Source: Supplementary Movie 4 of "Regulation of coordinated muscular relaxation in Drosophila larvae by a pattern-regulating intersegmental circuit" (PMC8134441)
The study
The authors examine Canon neurons, a class of interneurons repeated along the segments of the Drosophila larval nerve cord, and test what they do in crawling by activating or silencing them.

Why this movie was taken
It is part of a silencing test. Third-instar larvae were cut open along the dorsal side, pinned flat and cleared of internal tissues ("semi-intact"), and the body-wall muscles were filmed during spontaneous backward peristalsis. Muscles carry Mhc-GFP; the display is false-coloured and no colour key is given. A title card introduces the control (yw > UAS-Kir, no Gal4 driver). The caption also covers an experimental animal, Canon-spGal4 > UAS-Kir, in which the potassium channel Kir2.1 lowers excitability in Canon neurons and also in Wave neurons; it probably follows the control in the same file, but this was not confirmed. Anterior is left. The card reads x4 (probably magnification) and x3 speed (three times real time). No frame interval or scale bar is known.

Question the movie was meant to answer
How do the body-wall muscles shorten and lengthen during backward peristalsis, and does this differ between the control and the silenced larva?

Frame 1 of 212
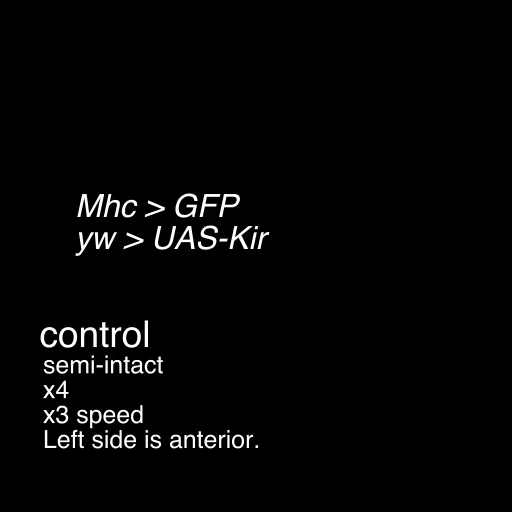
The system is the crawling circuit of a Drosophila larva and the body-wall muscles it drives. Each abdominal half-segment has about 30 muscles, each a single multinucleate fibre, excited by glutamatergic motor neurons in the nerve cord. Known work shows that central circuits can generate the segmental rhythm and that sensory feedback speeds and shapes it. In backward crawling, contraction starts anteriorly and passes tail-ward, each segment shortening and then relaxing as the next takes over. In the opened, pinned larva the cord and its motor nerves must remain connected for this to occur; the body cannot travel, so a contracting segment shortens largely by stretching its neighbours. Mhc-GFP marks muscle myosin, letting fibre length be followed; it does not report calcium or neuronal firing.

The experiment asks whether Canon neurons help set how strongly or how long muscles contract and when they relax. Kir2.1 would hold neurons near the potassium equilibrium potential, but the experimental driver also hits Wave neurons, so a defect could not be assigned to Canon alone.

The card identifies the animal as yw > UAS-Kir: without Gal4, Kir2.1 should be essentially absent and the circuit working normally. No muscle is visible yet, so its activity state is unknown.

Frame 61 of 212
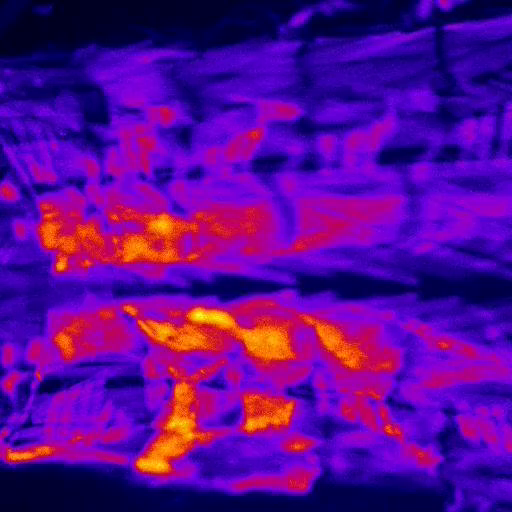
The control's body wall is now exposed, and its fibres may be caught partway through a contraction, though one image cannot establish a wave or its direction. Ventral longitudinal muscles flank the midline in repeated segmental blocks. Farther out, lateral transverse muscles run across the body axis, with dorsal longitudinal muscles near the cut edges. Longitudinal fibres shorten a segment, while transverse fibres pull around its circumference.

The anterior ventral blocks are shorter and carry denser Mhc-GFP than the longer, dimmer posterior ones. That fits anterior fibres shortening, which packs the same myosin into less length and thickens them, while posterior fibres are relaxed or stretched. Natural segment-size differences or uneven pinning could also explain it. The brightest patches are irregular and differ between the two sides, so some probably reflect folded, overlapping or uneven muscle rather than stronger neural drive. Following the segment boundaries will test this: a true backward wave should lengthen the anterior blocks as posterior ones shorten.

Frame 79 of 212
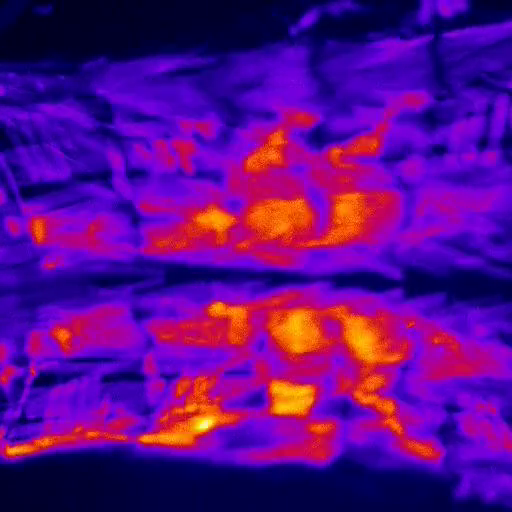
The control's body wall is now passing a contraction tail-ward, as the earlier test required of a backward wave. At first the anterior contraction was still building: until about frame 70 the two leading ventral segments shortened further, on one side by about a fifth and an eighth, and the segment boundaries behind them slid head-ward, as expected if shortening fibres haul in their relaxed neighbours. After a brief hold the movement reversed at about frame 73. The foremost segment then lengthened by roughly half on one side and a quarter on the other and its Mhc-GFP thinned out, the second stayed compact, and the third shortened, by about a fifth on the first side and less on the other. The boundaries around the compact pair were drawn tail-ward, the rear one about half as far as the front ones. More posterior fibres remain long and dim, so the wave has not reached them. Fixed size differences or pinning alone are therefore an unlikely explanation.

Probably, motor drive ends anteriorly as it rises in the middle segments, whose pull then helps stretch the relaxing fibres. The bright lateral column beside the releasing segment also spread and broke up, consistent with buckled muscle being pulled flat. The brighter transverse fibres beside the shortened segments may be merely compressed or contracting; in similar opened larvae transverse muscles do contract during backward waves (PMC6572865).

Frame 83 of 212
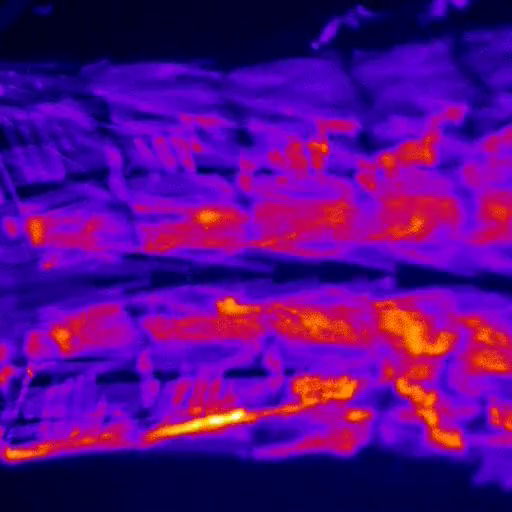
The control's wave has moved about one segment further tail-ward. The leading half of the previously contracted pair now relaxes: its ventral longitudinal fibres lengthen by about 40% in four frames and their Mhc-GFP spreads out on both sides. The second segment is carried tail-ward and begins to lengthen, by about a fifth on one side but hardly at all on the other, so the two sides do not release equally. Behind it, the next segment's ventral muscle becomes denser as its front boundary moves tail-ward. That fits recruitment, although its rear boundary is out of view and its length cannot be checked.

The most anterior boundaries hardly move. Probably, falling motor drive lets the middle fibres yield to the pull from behind, with elastic recoil helping.

Lateral transverse fibres beside the lengthening segments separate into distinct parallel straps, suggesting that much of their earlier brightness was crowding. One strip near the cut edge brightens while being drawn out, so intensity alone is not a reliable measure of contraction.

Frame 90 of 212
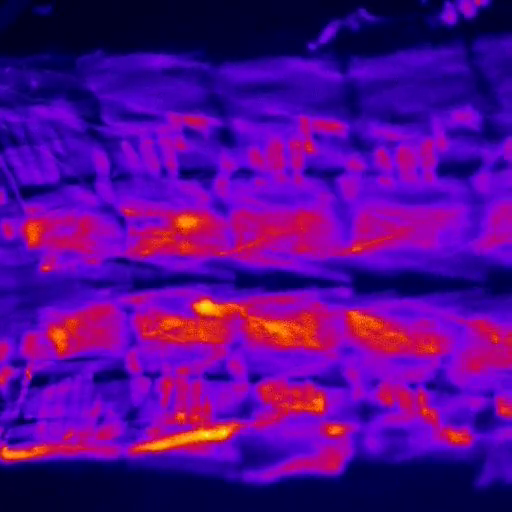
The control's last contracted middle segment in view now lets go, and then the muscle ahead of it is drawn back toward the head. The trailing member of the earlier contracted pair lengthens by about 30% on both sides and its Mhc-GFP thins out; the side that had lagged follows, so its delay was one of timing, not a failure to relax. The neighbouring transverse fibres open into separate straps, mostly early in the interval.

From about frame 86 the boundaries ahead move head-ward together, and by about frame 88 the trailing boundary has joined them. The segment two ahead becomes shorter, by about 10% on one side and nearly 20% on the lagging side, and somewhat denser. This may be passive: the pull that had stretched those fibres is fading. But the slide is still speeding up at frame 90 and resembles the head-ward pull seen while the anterior segments were first contracting, so renewed drive farther forward cannot be excluded. No compact new block has formed.

The partly visible segment behind also dims, suggesting that its contraction is easing and the wave has moved out of view. Its length cannot be checked.

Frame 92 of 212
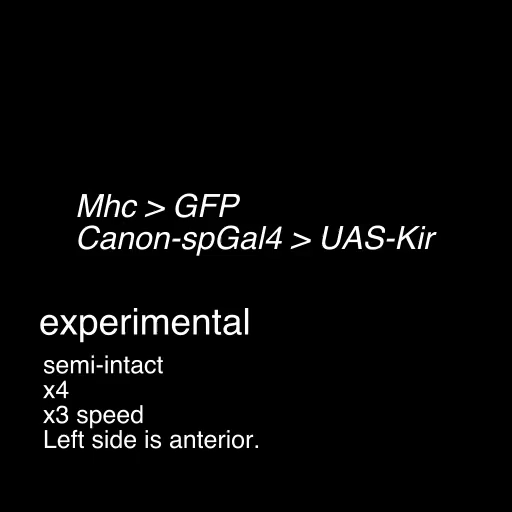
The control's body wall was still moving when its recording ended: the segment boundaries were sliding head-ward at increasing speed up to frame 90, and frame 91 only repeats that image, so it shows no resting state. Whether the muscle would have settled or begun another wave was not recorded. Its muscles still give a baseline of overlapping shortening, then release segment by segment toward the tail, each segment lengthening over about four to seven frames, though the wave's posterior end was never seen.

The card now confirms that the silenced larva follows, at the same stated magnification and speed; none of its muscle is visible yet. Kir2.1 in its Canon and Wave neurons should make them harder to fire, while muscle and motor neurons should remain directly unaffected if the driver is as specific as described. If Canon neurons help end contraction, segments should stay short longer and overlap more with their neighbours. If they mainly support excitation, shortening should be weaker or fail to spread. A wave slowed in every phase would point instead to slower propagation. One animal of each genotype can illustrate such a difference, but cannot establish it.

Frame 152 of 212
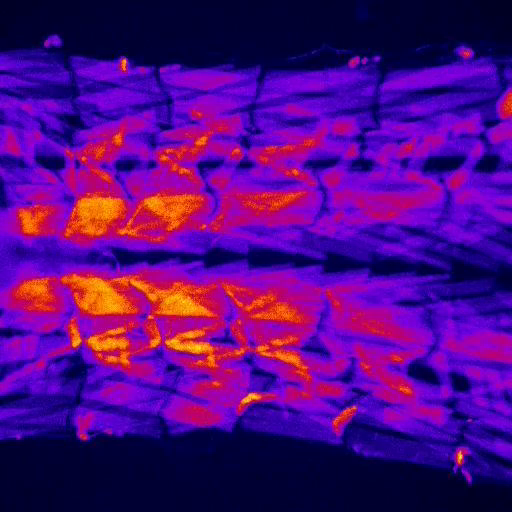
The silenced larva's body-wall muscles may be caught in an anterior contraction spanning several segments, but this first view cannot show whether they are driven or how long they have been short. On both sides, the ventral longitudinal blocks are shortest and densest in Mhc-GFP toward the head, then grade over about three segments into longer, dimmer ones. Dorsal longitudinal segments also lengthen toward the tail. The sharp-edged bright wedges within the ventral blocks probably mark overlapping fibre layers, and the bent, bright lateral fibres on one side may be buckled by shortened neighbours, so brightness again overstates contraction.

The muscle pattern looks grossly intact, as expected if Kir2.1 acts in neurons. Several compact segments at once would fit delayed relaxation after silencing, but the control also began with short anterior segments, and natural size or pinning could contribute. The test is whether these anterior blocks lengthen promptly as posterior ones shorten, or stay short alongside them.

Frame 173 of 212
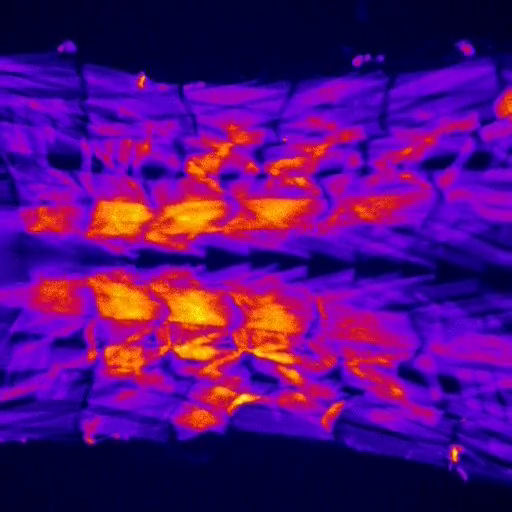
The silenced larva's muscles are recruiting a contraction toward the tail while the segments ahead remain short. Until about frame 158 little moves. Then the anterior boundaries begin to slide tail-ward while the posterior ones are pulled head-ward, so the segments between them are actively shortening: the second and third large ventral blocks each lose about 12-14% of their length on both sides and their Mhc-GFP becomes denser. From about frame 168 the posterior boundaries turn tail-ward too and the anterior ones speed up. The fourth block has also shortened slightly, by about 5-10%.

Only the most anterior block in view clearly thins. The next is carried tail-ward almost without lengthening, although the transverse fibres beside it on one side open into straps, so release is starting unevenly. Three compact segments now overlap. That could mean delayed relaxation after silencing, but the control also had about three short segments around frame 76, so the number alone does not separate them; how promptly these lengthen next is decisive.

One cut edge is drawn toward the midline, but the opposite edge moves outward and the midline shifts slightly the same way. Much of this is therefore the body wall sliding sideways, although circumferential muscles on that side may be pulling too.

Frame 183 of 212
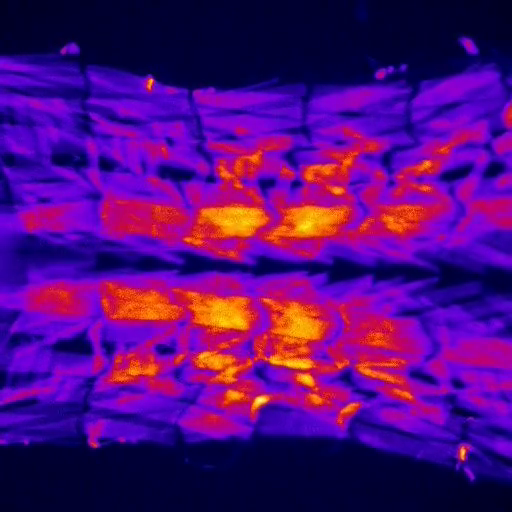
The silenced larva's muscles do hand the contraction on, so Kir2.1 has not blocked relaxation, but the release is gradual and still incomplete. The leading compact segment, which had merely been carried along, now lengthens: its ventral longitudinal fibres gain about a third on one side and a little over a quarter on the other, where Mhc-GFP stays denser. The second segment slides tail-ward and lengthens only about 5-10%, while the third keeps shortening slightly. The one behind them shortens by about 13% and becomes denser on both sides as its front boundary is pushed back faster than its rear.

This release has taken ten frames, whereas a control segment gained about 40% in four. Shortening is slow as well: the third segment here took about twenty frames to lose a fifth of its length on one side, against about six in the control on the corresponding side. The whole wave is therefore stretched in time, not only its relaxation. Probably, motor drive fades slowly in the leading segment, or the pull from behind builds slowly because the next segments are recruited late; length alone cannot separate these. A generally slower wave in this animal, or uneven pinning, would look much the same.

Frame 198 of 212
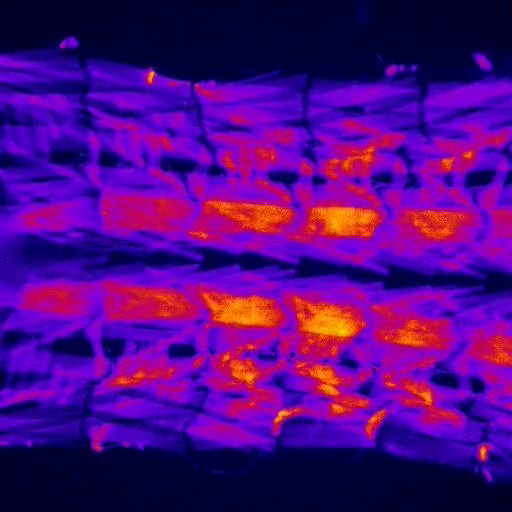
The silenced larva's muscles are still passing the contraction tail-ward, but the two sides release unequally. On the side that led before, the front compact segment now lets go: its ventral longitudinal fibres lengthen by roughly a quarter, mostly in a quick step at about frames 187-193, Mhc-GFP thins, and the transverse fibres beside it open into straps, while the next segment is carried tail-ward still compact. On the lagging side, the same two segments stay dense and lengthen only about 15% and 8%, together rather than in turn.

Most of this movement occurs by about frame 193, then slows. The segment behind shortens by only about 5% as both its boundaries slide tail-ward, and the partly visible muscle behind it becomes denser on the lagging side. The pull therefore probably comes from contraction beyond the view, with fading drive letting the anterior fibres yield.

The quick step shows that at least one segment can still lengthen at close to the control's pace once it yields; what is late is its onset. That fits prolonged motor drive after silencing, but a posterior pull that arrives late or stays weak could also leave fibres short. The control also lagged on one side, so asymmetry alone cannot be attributed to Kir2.1.

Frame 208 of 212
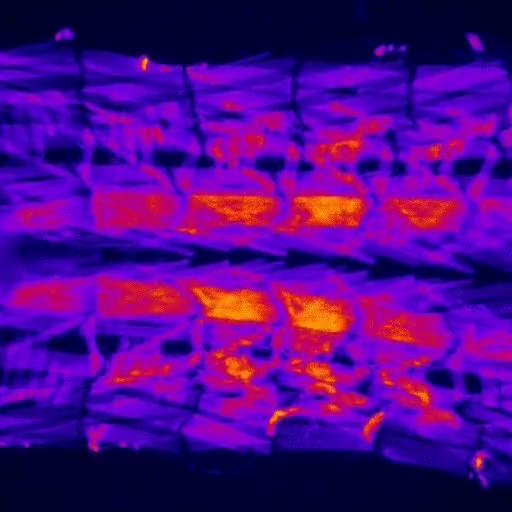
The silenced larva's posterior pull now fades, yet its middle segments stay short. Through about frame 205 the anterior boundaries hold almost still, but the fourth ventral segment begins to relax: its rear boundary is drawn further tail-ward, it lengthens by about 6% on both sides and its Mhc-GFP thins a little. Then all boundaries slide head-ward together just as the partly visible muscle behind dims, most clearly on the lagging side, so its contraction is probably ending. The most anterior large ventral segments give back about 4-5% of their length. This resembles the control's head-ward slide and is probably elastic, since no new compact block forms. The cut edge that had been drawn in also moves outward, and the body wall is now slightly wider than at the start, so circumferential tension may be easing.

The compact pair on the lagging side and one compact segment on the other keep nearly the same length and density. The third segment thus stays short while the one behind it lengthens, the reverse of the order in which a wave should release them.

Persistent motor drive after silencing could hold these segments short. But they could equally be slack and relaxed, left unstretched by a weak pull, or naturally short; muscle length cannot separate these.

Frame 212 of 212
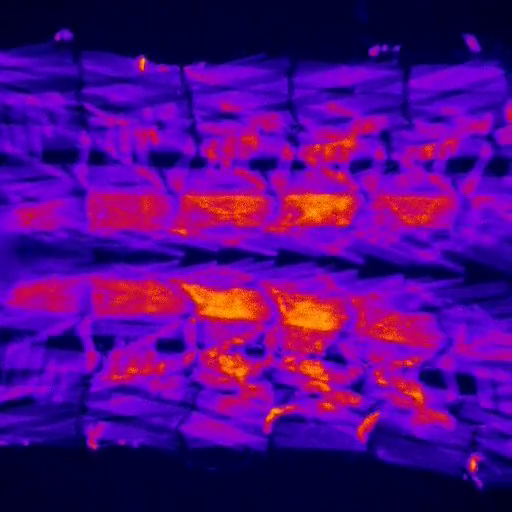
The silenced larva's body wall is still recoiling, more slowly, when the recording stops. The segment boundaries slide head-ward together and lose speed, but they are still moving at frame 211, and frame 212 only repeats that image, so a settled state is not seen. No new contraction is in view. The compact ventral segments on both sides ride along at almost unchanged length and Mhc-GFP density, while the muscle ahead of them shortens by about 3%. This shared, slowing shift fits stretched anterior fibres recoiling elastically as the posterior pull fades, rather than renewed drive.

That the compact segments stay short even as tension falls does not prove their motor neurons are still firing: slack fibres would look the same.

Across the recordings, the silenced larva still propagated a backward wave, but segments took about three times as many frames to lengthen as in the control, and its third segment never regained its starting length, whereas the control's third segment ended longer than it began. This fits Canon neurons helping to end contraction. Shortening was slowed too, however, so a slower wave overall is not excluded. With one animal each, Wave neurons also silenced and no record of neural firing, it remains suggestive.

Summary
In the crawling circuit, the nerve cord excites body-wall muscles segment by segment. In backward crawling the contraction passes tail-ward. Because the opened larva is pinned, shortening segments stretch their neighbours, and Mhc-GFP shows fibre length rather than firing.

In the control (muscle seen at frames 61–90; 91 repeats 90), anterior segments were still shortening until about frame 70, pulling the segments behind them head-ward. From about 73 the foremost lengthened as the third shortened, the second released by 83 and the third by about 88. The boundaries then slid head-ward, still speeding up when the recording ended.

The silenced larva, with Kir2.1 in Canon and Wave neurons, began with several short anterior segments (152). From about 158 contraction spread slowly tail-ward. Release was gradual (173–193) and unequal between sides. The fourth segment began to relax (198–205) while the third stayed short, and the boundaries then recoiled head-ward (205–211; 212 is a repeat). Prolonged motor drive would explain this, but slack fibres, weak posterior pull or a slower wave could look similar.

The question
The movie answers this partly. It shows clearly how the muscles change length: fibres shorten in overlapping segments, hauling relaxed neighbours toward them, then lengthen as contraction moves tail-ward (frames 61–90 in the control, 158–198 in the silenced larva).

The two animals differ visibly. A control segment lengthened in about four to seven frames, one gaining about 40% in four (79–83); in the silenced larva the two segments that did lengthen took about 14–19. The control's third segment ended about 10% longer than when first seen, whereas the silenced larva's ended about 17% shorter. The number of short segments is not a clear difference, since about three overlapped in both (76 and 173).

This fits slower, less complete relaxation, but the slowing is not specific to it: the third segment's shortening by about a fifth also took about twenty frames, against six. The cause is not settled: there is one larva per genotype, Wave neurons are also silenced, starting states and views differ, and neither wave is seen from end to end.

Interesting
First, the two sides released unequally in both larvae (frames 83 and 198). Left and right motor circuits may end contraction partly independently, or pinning may be uneven. I am confident of the asymmetry, not its cause. Bilateral motor neuron calcium imaging in isolated cords would remove the pinning effect.

Second, in the silenced larva the third segment stayed short while the fourth, recruited later, began to lengthen (198–205), and it remained short as tension fell. Either its motor drive persisted, or relaxed muscle needs a neighbour's pull to lengthen, so length lags behind neural shut-off. The reversed order is clear but small, about 6%; its cause is open. Recording muscle potentials or calcium with length, then gently stretching a short segment, would separate slack from active fibres.

Third, one cut edge in the silenced larva moved inward during the wave (by 173, still at 183) and had moved back out by 211. The midline shifted the same way and the opposite edge moved outward, so much of this was the body wall sliding sideways; the half that narrowed did so by only about 5%. Transverse muscles do contract during backward waves in similar preparations (PMC6572865), but their active share here is uncertain. Calcium imaging of transverse and longitudinal muscles, in several larvae of each genotype, would test this.

